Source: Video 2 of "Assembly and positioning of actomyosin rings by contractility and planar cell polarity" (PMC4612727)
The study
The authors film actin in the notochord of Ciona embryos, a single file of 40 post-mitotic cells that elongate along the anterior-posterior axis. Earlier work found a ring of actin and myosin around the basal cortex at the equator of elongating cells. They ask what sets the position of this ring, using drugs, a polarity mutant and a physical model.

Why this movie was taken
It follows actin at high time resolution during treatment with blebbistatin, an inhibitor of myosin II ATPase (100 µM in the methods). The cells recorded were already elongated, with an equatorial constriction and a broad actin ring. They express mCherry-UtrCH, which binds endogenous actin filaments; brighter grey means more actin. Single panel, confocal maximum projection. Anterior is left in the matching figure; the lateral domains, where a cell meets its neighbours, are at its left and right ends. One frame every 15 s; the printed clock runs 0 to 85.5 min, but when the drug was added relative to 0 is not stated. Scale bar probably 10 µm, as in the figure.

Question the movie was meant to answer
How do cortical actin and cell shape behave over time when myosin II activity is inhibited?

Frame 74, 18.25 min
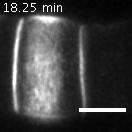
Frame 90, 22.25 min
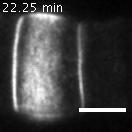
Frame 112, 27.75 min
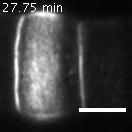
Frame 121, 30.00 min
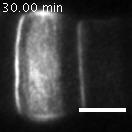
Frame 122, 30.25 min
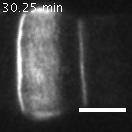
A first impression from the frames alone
The band's posterior margin stays almost fixed in the field while both cell-cell contacts move several µm posteriorly past it. Seen: from about 14 min the posterior margin of the UtrCH band, and the posterior end of the edge-on basal strip, stay within about 1 µm in the field. Over the same period both lateral domains move roughly 6-7 µm posteriorly. The band therefore becomes 'anterior' mostly because the cell's ends move, not because the band visibly travels forward. Inference: the basal cortical network may be held by the notochord sheath while the contacts and cell body slide past, or actin may be lost posteriorly and renewed anteriorly at a matching rate. The first reading would add a sheath reference frame to the contractility/polarity tug-of-war. A technical alternative is that a tilted cell leaves the imaged z-range along a line fixed in the field. The edge-on basal strip ending at the same place argues against this, but does not exclude it.

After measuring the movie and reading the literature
Actin band stays put while cell ends move
In one sea-squirt notochord cell with myosin blocked, the rear edge of the actin band stays almost still in the picture while both cell ends move 6-7 µm past it, but this near-stillness was seen in only 2 of 5 bands, and the movies cannot tell a band held in place from ordinary drift of the tissue.

The tests that would decide the cause cannot be run: no sheath or outside-tissue landmark is visible, and there are no raw stacks and no usable drug-free movie. What follows is about motion in the picture.

Blebbistatin brings the equatorial actin band of Ciona notochord cells to the anterior pole, which the authors describe as ring migration. In Video 2 the posterior edge of the band barely moves from frame 57 on (0.2 µm) while the contacts move 6.2 and 7.3 µm. The tracker recovers injected drift. A fixed threshold adds about 1 µm of anterior drift, and z-clipping is unlikely.

The claim must be narrow. In all 5 bands of three movies the contacts outrun the edge, which the paper already reports, but the edge is near-static in only 2 of 5 (slopes 0.04 and -0.08; others 0.31-0.44). Even in Video 2 the edge retreats at 185 nm/min in frames 1-30 and 111 in frames 61-90, when the contacts are nearly still or move slightly anteriorly.

Is the network held? If so, the edge should ignore changes of contact speed. Over 31 segments the pooled slope is 0.64, interval -0.02 to 1.30, so neither holding (0) nor carrying (1) is excluded. Texture conflicts. In Video 3 band texture is near still in 11 of 12 segments, and Video 4 peaks at zero shift. But in Video 2 it flows anteriorly in frames 181-242, the result for frames 58-180 depends on the method, and late texture near the edge moves posteriorly at about 100 nm/min. In Video 3 cell 1 the posterior half moves with or faster than the contacts in 5 of 6 segments, with weak correlations. A static image pattern affects still-looking texture. At the second splice in Video 3 the margins jump too, unlike Video 2.

I favour tail drift plus the published anterior retreat (about 70%) over sheath-held sliding (about 20%); the weights are judgement.

The source's kymographs 2E and 2I show slanting contacts beside a steadier edge; its schematic straightens the contacts, and the ring measurements opened are in the cell frame. It neglects matrix friction on evidence from untreated embryos. Talin staying at the equator is compatible with some coupling, no more. The nearest opened papers, the source and a preprint with the same drug-induced shift, do not discuss sliding in the passages read. What is left as new is a question about frame of reference, which a sheath marker would answer.

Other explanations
1. Sheath-held basal network with contacts sliding posteriorly (about 20%). For: static margin in 2 of 5 bands, near-still band texture in Videos 3 and 4, talin left at the equator (source Fig. 2-S2). Against: 3 of 5 margins drift; the Video 2 margin and texture move anteriorly in the field when contacts are still; texture near the margin moves posteriorly at about 100 nm/min late in Video 2; posterior-half texture in Video 3 cell 1 moves posteriorly at +103 to +316 nm/min in 5 of 6 segments (weak correlations, 0.20-0.35), and Video 3 cell 2 band texture at +97±20 in frames 1-60; the paper finds no sign of matrix friction in untreated embryos. Not tested: any matrix marker.
2. z-range clipping or parallax (about 5%). Against: two margins at different x in one field of Video 3, with a second ring later forming posterior to the margin; edge-on strips end with the band in Video 2. Raw stacks not available.
3. Stage shift or splice artefact (about 2%): most displacement is smooth; Video 2 margins do not jump with contacts, though Video 3 margins do at the second splice.
4. Bleaching or threshold effect (about 3%): band signal falls from about 190 to 74; a fixed threshold adds about 1 µm of anterior drift, but cannot make 6-7 µm.

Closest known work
Nearest: PMC4612727 (opened; source): the same relative motion, measured in the cell's frame and read as ring migration. Left as new: only the description that the band edge is near-static in the field in 2 of 5 bands, and the untested sliding reading. PMC13042197 (passages opened; preprint): para-aminoblebbistatin shifts the basal ring anteriorly and basal membranes attach to matrix; no sliding past a fixed band in the passages read. PMC3913557 (passages opened): cortical flow builds the ring; basal domain contacts the notochordal sheath. PMC7661463 (passages opened): review repeating the tug-of-war account. PMC5061546 (opened, abstract passage only): cells and basement membranes slide along each other in C. elegans. PMC7263567 (search abstract only): integrins and basal actomyosin in fly follicle cells.

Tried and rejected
Coupling of margin to contact speed: 31 segments, slope 0.64 (-0.02 to 1.30), undecided. Jitter test: first version smoothed the margin and included a splice; redone frame by frame, contacts share jitter (r 0.64-0.82) and band follows in part (r 0.02-0.47, slopes 0.19-1.24), so uninformative. Posterior texture as sheath proxy: static pattern possible. The neighbour cell's texture appears to move anteriorly (-61 to -147 nm/min, correlation 0.15-0.32) unlike any other feature, which shows how unsafe weak texture is. Outline kymographs: too noisy as a landmark. First margin detector failed on Video 3 and was replaced. z-clipping, splice and threshold artefacts as main cause.

